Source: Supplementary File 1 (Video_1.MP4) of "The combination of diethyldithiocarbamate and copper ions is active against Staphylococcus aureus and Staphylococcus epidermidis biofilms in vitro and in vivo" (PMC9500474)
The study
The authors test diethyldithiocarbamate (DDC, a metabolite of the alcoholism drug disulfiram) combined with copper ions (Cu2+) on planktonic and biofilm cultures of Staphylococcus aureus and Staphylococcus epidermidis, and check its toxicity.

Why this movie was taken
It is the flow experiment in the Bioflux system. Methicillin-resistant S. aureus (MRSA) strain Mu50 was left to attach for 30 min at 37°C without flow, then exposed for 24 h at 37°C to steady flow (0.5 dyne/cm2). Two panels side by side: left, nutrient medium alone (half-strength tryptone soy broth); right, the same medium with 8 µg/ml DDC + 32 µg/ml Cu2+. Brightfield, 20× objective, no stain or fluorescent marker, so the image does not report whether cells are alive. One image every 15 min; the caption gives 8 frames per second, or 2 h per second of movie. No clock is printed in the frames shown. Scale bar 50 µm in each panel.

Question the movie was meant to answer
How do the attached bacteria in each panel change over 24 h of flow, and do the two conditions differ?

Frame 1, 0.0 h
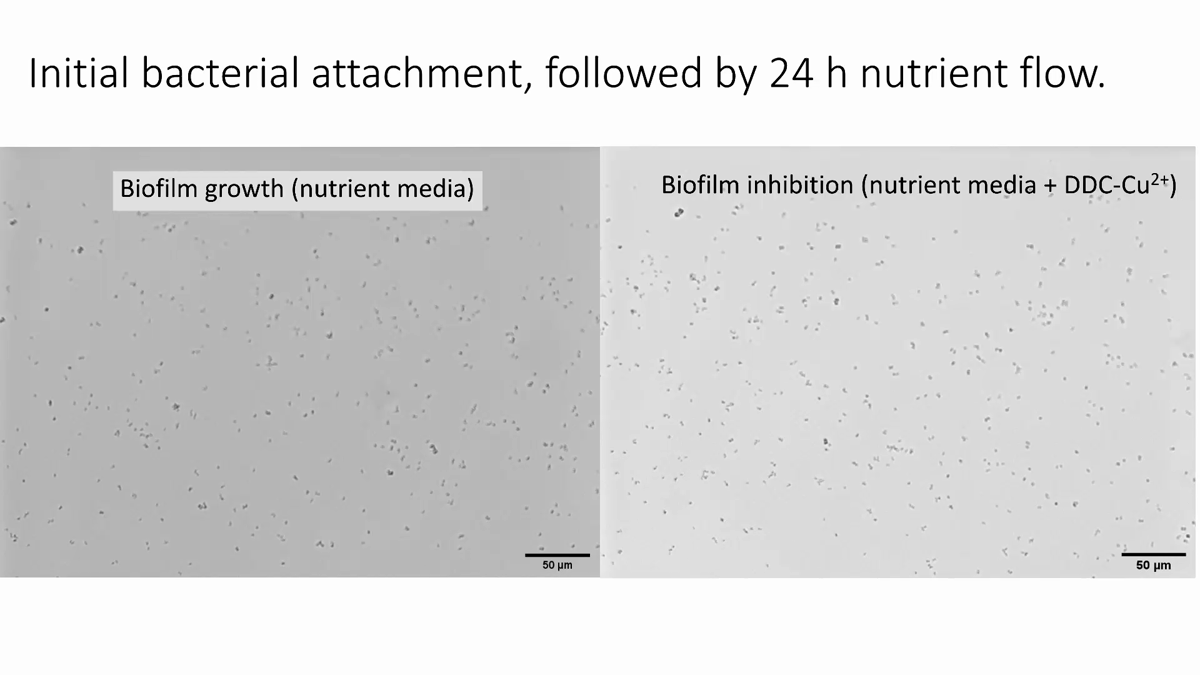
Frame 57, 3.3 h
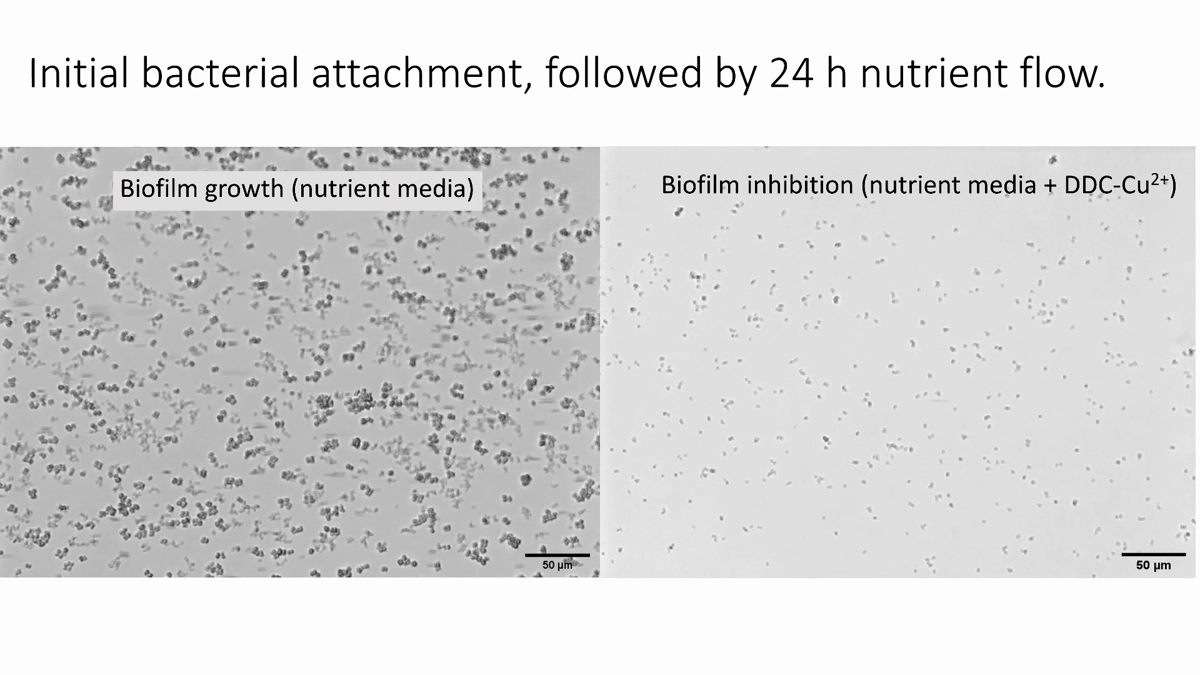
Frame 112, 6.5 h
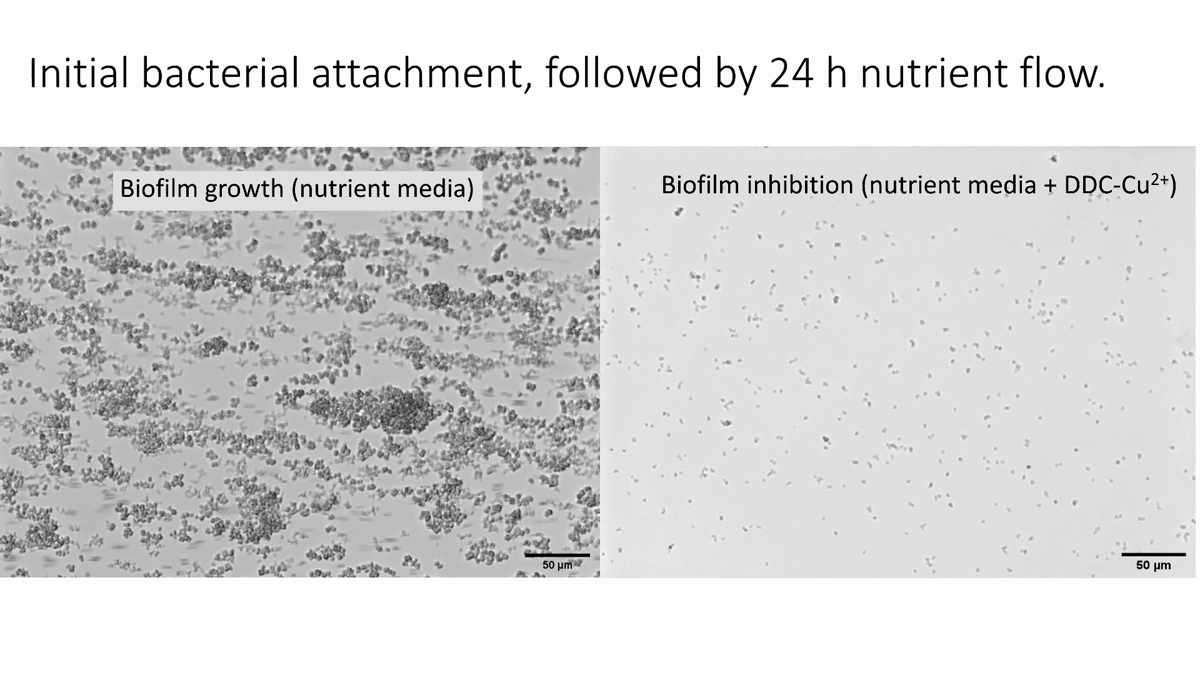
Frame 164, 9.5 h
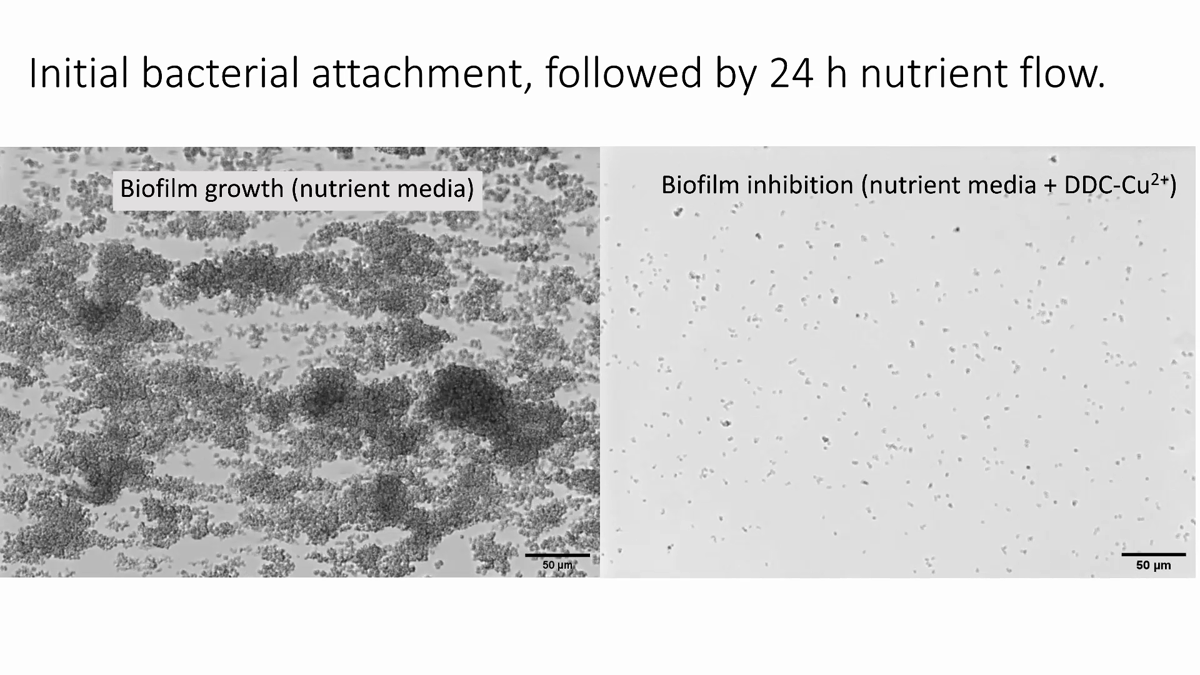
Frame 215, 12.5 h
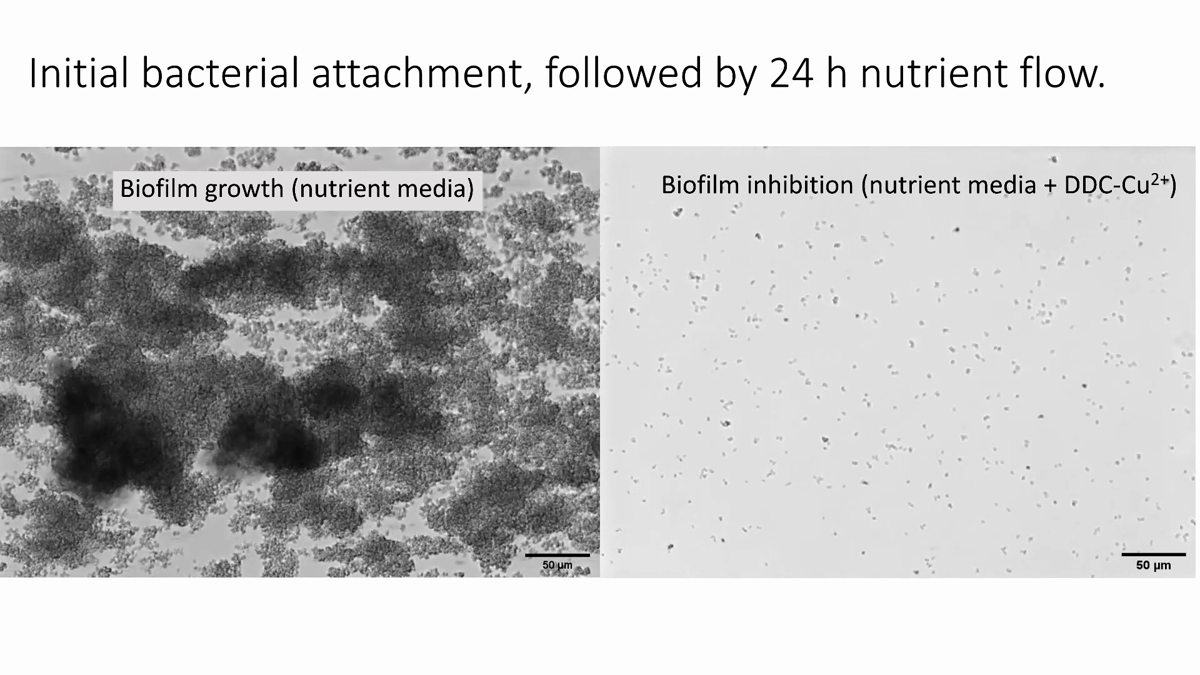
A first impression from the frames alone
Ready-made clusters reach only the untreated field within the first minutes, too early for a growth block to explain. Seen: within about 15 min roughly 130 compact multicellular objects settle between the untreated founders, while few reach the treated field, although it began with slightly more attached cells. Inference: stopping division cannot remove clusters that already exist, and dead clusters should still drift and land. The early gap therefore points to unequal loose inoculum, or to a very fast effect of DDC-Cu2+ on clump cohesion, release or re-attachment. Established: vancomycin-intermediate strains such as Mu50 have thick walls and reduced autolysis, which could leave daughters joined as ready-made clusters. It matters because part of the later biomass contrast may come from delivery rather than from growth.

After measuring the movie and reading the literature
Early clumps reach only the untreated channel
In the first 15-minute step after flow began, 109 new objects, mostly clumps of bacteria, appeared in the one untreated field and 4 small specks in the one drug-treated field, although cells already stuck down enlarged about equally in both; why so few clumps came to the treated field is untested.

What cannot be settled comes first. There is one field in one channel per condition, no single-agent flow channel and no second movie, so nothing here identifies the cause of the difference.

Mu50 staphylococci stick for 30 min and are then perfused with plain medium or with DDC plus copper. The flagged stretch is three snapshots at nominally 0, 15 and 30 min. In the first step, 109 new objects appear among 305 attached founders in plain medium, and 4 among 347 in drug. The number hardly depends on threshold, and control clumps pasted into the drug image are mostly found even at a quarter of their darkness. The observation stands.

Most arrivals are larger than founders, with 3.4 times the median integrated darkness, though 9% are founder-sized. They could not have grown in place: founders gained about 20%. Of the sites, 61% still hold an object seven images later, against 15% by chance; some objects leave.

The useful comparison is timing. Founder growth in the first step does not differ measurably between fields (difference 0.02, interval -0.03 to 0.08), but differs by the second and third steps, and treated founders then stop. In the first step 331 of 347 treated founders keep their place. So, in this field, the shortage of arrivals precedes both slowed growth and any loss of attached cells.

Motion-smeared new objects total 113 in eight untreated images and 1 in the treated ones. Fewer clumps were moving near the treated surface. Three causes fit: different loose inoculum or upstream reservoir (about 50%), weaker or late flow (about 25%), or a rapid drug effect on clumps (about 20%). Against simple seeding, the treated field had more founders, arrivals were bigger than founders, and supply continued for hours. Against weak flow, growth in the treated field stops, so drug probably arrived. Against a rapid drug effect, founders first behaved normally. The thick-wall idea is untested.

New-site material is 0.84 of the 2.15-fold darkness at 15 min, so early coverage in the control is not a pure growth readout. The paper's main contrast is not undone: treated founders truly stop, and later control arrivals may be progeny shed upstream, which the drug would suppress.

The paper reports aggregation "within 8 h" and Figure 4 shows only 0, 8, 16 and 24 h. Figures 2, 3, 6 and the supplementary image do not show arrivals. Drifting S. aureus clumps in this device are known (PMC6637047), and aggregate- or single-cell-started biofilms reached similar size at 24 h elsewhere (PMC8388712). What remains is a count at flow onset, useful as a caution about delivery.

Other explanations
1. Very fast DDC-Cu2+ effect on clump release, cohesion or re-attachment, about 20%. For: the shortage starts in the first image after flow; the static impedance trace for the combination is flat or slightly negative from the start. Against: 331 of 347 founders stay and treated growth is normal for that step. Needed test (single agents, pre-killed clumps): not available.
2. Weaker, delayed or partly blocked flow in the treated channel, about 25%. For: 1 smeared new object in eight images against 113; no independent flow readout; a late-arriving drug would also explain normal first-step growth. Against: a smeared object and a shifting cluster at images 2-3, partly beneath or above the counted area; treated founders plateau by image 4, so some drug probably arrived.
3. Growth in place within 15 min: below 3%.
4. Image artefact (contrast, threshold, field jump): below 2% for the first step.
5. A longer real gap between images 1 and 2, about 5%: founder increments of about 1.2-fold per step before and after argue against it; no clock is printed.
Mu50 thick walls or poor daughter separation as the source of clumps: untested; one strain only.

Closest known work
Nearest: PMC6637047 (opened), S. aureus UAMS-1 in BioFlux at 0.15-1.5 dyne/cm2. Same: clumps formed upstream break loose, pass through the field, shed and roll; unattached cells are present even early. Left as new here: a count at flow onset in one untreated and one drug channel, with the gap preceding a founder growth difference.
PMC4807362 (opened): landed preformed aggregates shape Pseudomonas biofilm; deliberate seeding, no drug comparison like this.
PMC8388712 (opened): aggregate- and single-cell-started S. aureus biofilms did not differ significantly in biomass, area or thickness at 24 h; this speaks against early clumps deciding the endpoint.
PMC10891534 (opened): drug in BioFlux after attachment; no arrival count in passages read.
PMC12838442 (opened): related dithiocarbamate plus copper; no flow arrivals in passages read.
PMC12844980 (opened): S. aureus coverage under flow as growth, exodus, regrowth; no separate arrival term in passages read.

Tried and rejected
Detection failure in the brighter treated panel: rejected by spike-in and threshold sweep. Arrivals hidden by the label: rejected. Growth in place: rejected. Gross focus change: not seen. My own first persistence figure (90%) was inflated by crowding (chance 42%) and is replaced by 61% v 15%. My first streak count (width at least twice height, any size) was loose; the stricter count with a vertical control replaces it. Later untreated steps are less reliable: vertical jumps of about 3 px and crowding, with founder matching falling to 40% by image 9. A check returned nothing. Searches 14-17, 21-22, 26-28 and 35 found no paper counting unequal clump arrival between drug and control BioFlux channels; that is absence within these searches only.

